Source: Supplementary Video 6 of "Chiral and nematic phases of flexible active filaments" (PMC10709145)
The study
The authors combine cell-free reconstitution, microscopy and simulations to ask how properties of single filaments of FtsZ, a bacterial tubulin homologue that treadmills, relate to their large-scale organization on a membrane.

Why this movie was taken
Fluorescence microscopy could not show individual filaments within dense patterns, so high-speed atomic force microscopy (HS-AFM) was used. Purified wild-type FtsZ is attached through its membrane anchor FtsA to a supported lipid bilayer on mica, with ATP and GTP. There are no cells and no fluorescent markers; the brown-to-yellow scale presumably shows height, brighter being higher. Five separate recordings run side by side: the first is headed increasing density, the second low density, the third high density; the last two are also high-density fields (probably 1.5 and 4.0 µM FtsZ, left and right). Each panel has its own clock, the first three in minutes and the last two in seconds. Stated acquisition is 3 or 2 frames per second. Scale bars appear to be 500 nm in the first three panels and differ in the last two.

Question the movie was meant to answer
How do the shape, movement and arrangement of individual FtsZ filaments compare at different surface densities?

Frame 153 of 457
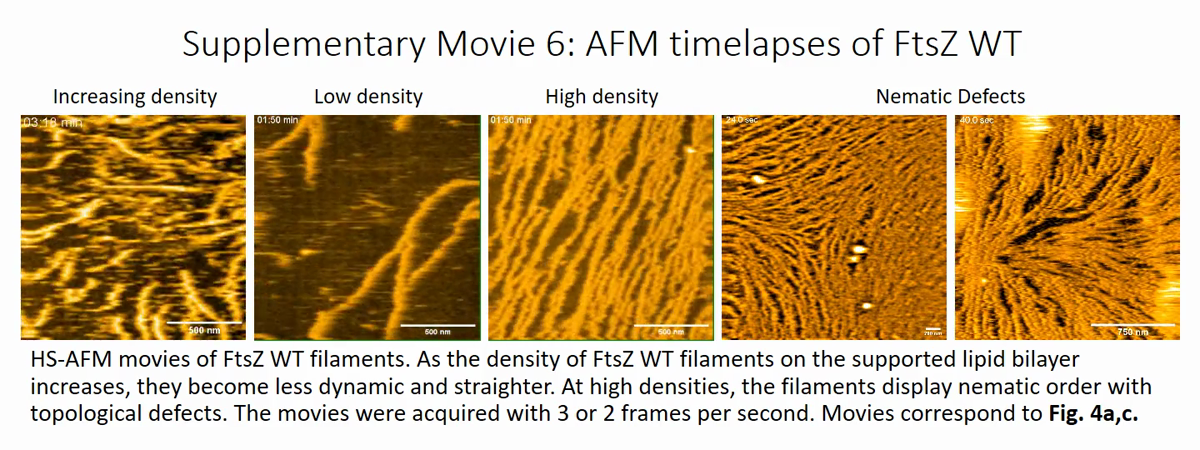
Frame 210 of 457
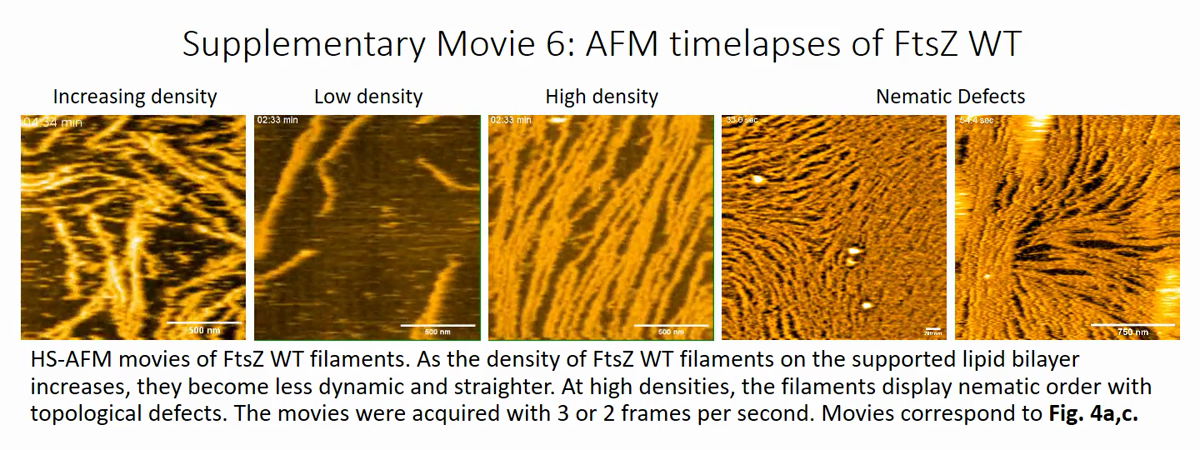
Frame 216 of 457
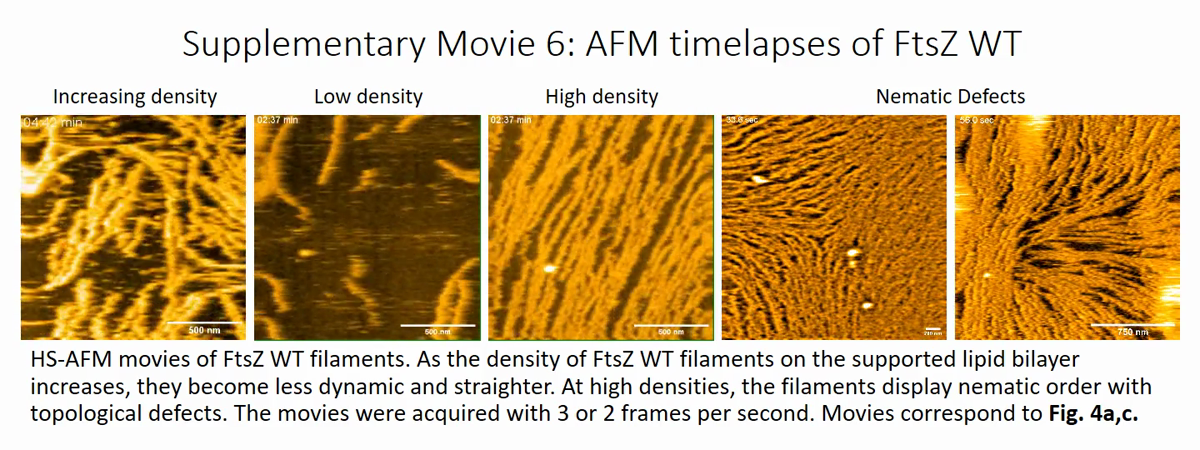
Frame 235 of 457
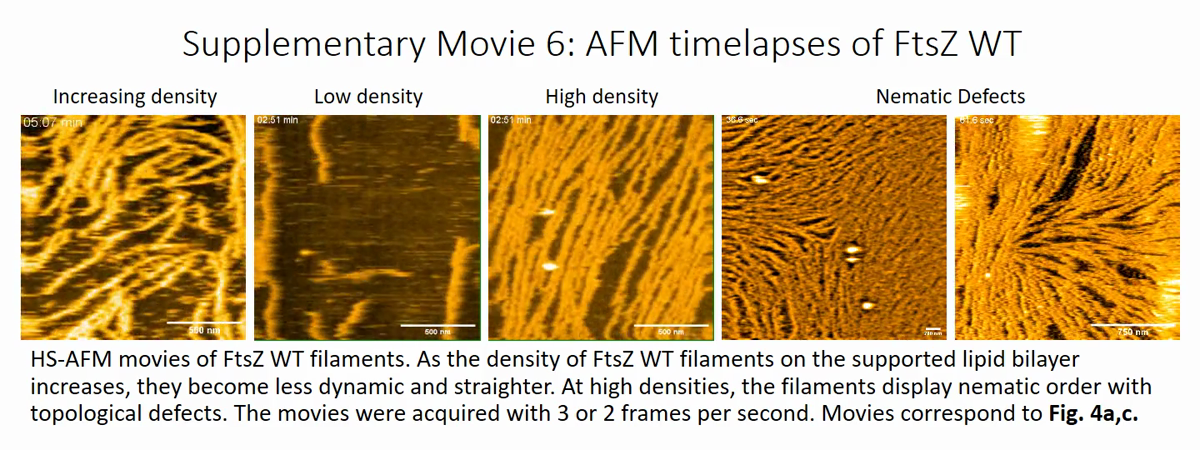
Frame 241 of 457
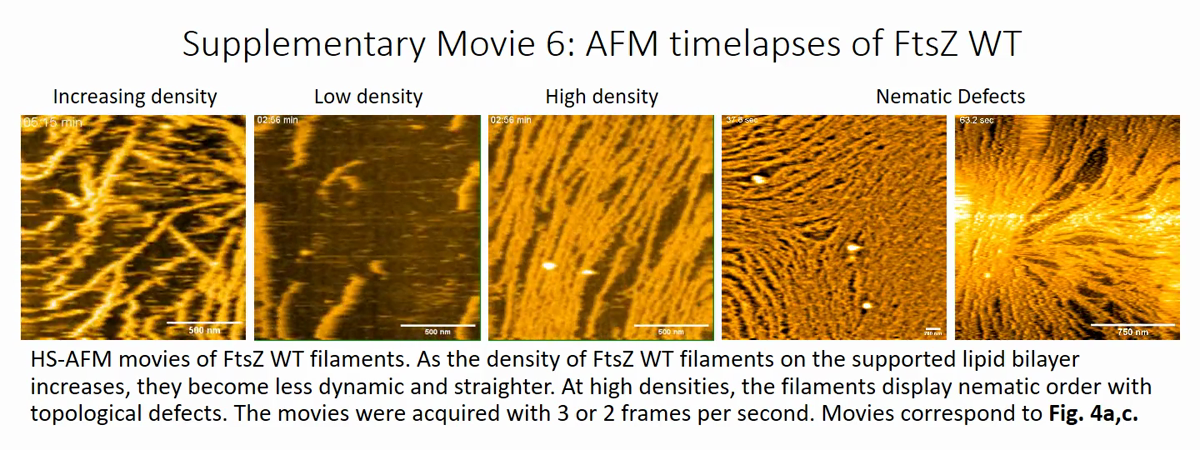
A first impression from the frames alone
The isolated +1/2 core stays in place although its surroundings keep remodelling. Seen: after the annihilation the fan converges on one core to 114.4 s while gaps beside it open and close. Its main displacement, around 71–74 s, is shared with the surroundings and resembles scan drift. Known: +1/2 defects in motor-driven active nematics usually self-propel. Inference: treadmilling turns over filaments whose subunits stay put, so it may generate little net active stress in the sheet. Alternatively, the core is pinned, for example by the small bright particle visible near it in several scans.

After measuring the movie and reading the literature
FtsZ defect wanders but goes nowhere
In a dense sheet of bacterial FtsZ filaments, one comet-shaped fault in the alignment wobbles by 100-200 nm but makes almost no net headway in two minutes while the filaments around it are constantly rearranged, which the authors already describe, and also simulate, as limited defect mobility.

In a dense film of treadmilling FtsZ the filaments line up like a liquid crystal, with point faults in the alignment. In driven films the comet-shaped (+1/2) fault is expected to propel itself. The first reader noticed one that seems to stay put.

First, what cannot be shown or failed. The cause is untested: no stress or friction was measured, and only one isolated wild-type +1/2 core exists here. My own earlier suggestion, that this core is far less mobile than the self-propelled model predicts, failed: the same detector on the simulation movie gives equally small displacements (3 of 3 +1/2 tracks).

What is seen holds. Two +1/2 and one -1/2 defects start in the field; one pair annihilates at about 32 s and one core survives to the last real scan at 114.4 s. The jump at 71-74 s is a scan shift shared by the small particle and the bright relief. After registration the net displacement is about 70 nm in 114 s, with 100-200 nm excursions and an MSD that stops growing near 0.02 µm². It is not motionless: it moved headward at about 5 nm/s before the annihilation and back afterwards, and the whole-track slope (0.99±0.40 nm/s tailward) is formally non-zero. The direction reverses between segments and is headward again at the end, so there is no persistent travel. Meanwhile local texture correlation drops from 0.35 to 0.08 within about 6 s, scan noise included.

The nearby particle is not a pin: it moves 230-280 nm in the relief frame. The refuter 'other +1/2 cores travel readily' is met by 1 of the 2 cores in this field, but that one moved 407-473 nm across its axis and 47-95 nm along it, straight into annihilation, which looks like attraction between opposite charges.

The treadmilling explanation is not supported specifically. Slow +1/2 cores also occur in explicitly self-propelled simulations and in the slow-turnover mutant L169R (2 of 2 clear cores, a check, not drift-corrected). PMC11473364 argues independently that static subunits push little, but immobility here cannot tell that from friction (theory: PMC8791053).

The paper already says defects 'showed limited mobility and typically persisted longer than our observation time' and plots simulated MSDs. The finding is real and ordinary. The sideways path of one annihilating core is the only remainder, and pair attraction is an expected cause.

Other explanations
1) Treadmilling leaves subunits static, so little net active stress (first reader): not established, about 0.25. For: PMC11473364 argues monomers stay static and pushing forces are likely negligible. Against it as an inference from this movie: explicitly self-propelled filaments give equally slow +1/2 defects, and L169R, with slower GTP turnover, is slow too, so immobility does not discriminate.
2) Pinning by the small bright particle: about 0.05. The particle moves 230-280 nm in the relief frame while the core's net shift is about 70 nm.
3) Pinning by hidden relief or influence of defects outside the field: about 0.15; cannot be tested here.
4) Slow scan drift hiding motion: the 71-74 s jump is drift; the references disagree by at most about 2-3 nm/s, so motion of that size cannot be excluded.
5) Axis self-propulsion at the 40 nm/s treadmilling speed: excluded for this core, since it would give about 4.6 µm in a 2 µm field.

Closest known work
PMC10709145 (source, opened): the nearest. It states limited defect mobility in this same experiment and matches it to simulation. Left over: a registered track of one core, and the sideways path of one annihilating +1/2.
PMC11473364 (passages opened): FtsZ HS-AFM; static monomers, self-propulsion judged unsuitable, turnover heals nematic defects, L169R defects not resolved. This is the core of the first reader's mechanism; no +1/2 motility measure in the passages read.
PMC8791053 (passages opened): theory; +1/2 speed in dry systems scales as activity over friction, -1/2 not self-motile. Not FtsZ.
PMC6917738, PMC5979038: search hits, not opened.

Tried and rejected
Came out against my first report: the claimed gap between experiment and simulated MSD disappeared when the simulation movie was tracked; the published 0.4 µm² pools all flexure numbers and uses a coarse grid. Template-matching core and greedy particle tracking were replaced by Viterbi paths (8) and winding detection on 5-scan averages (14). The small particle was rejected as sole drift reference because it moves (20). Short-lag MSD is not interpreted. In the left field, transient +/- pairs near particles are noise and the only stable defect is a -1/2 (16). L169R: panel 4 has no core in view; panel 5 stops at frame 203, its stable defect is a -1/2 at the voids, and its other detections are noise (33). Not runnable: raw height data, stress measurement, a second isolated wild-type +1/2 core.

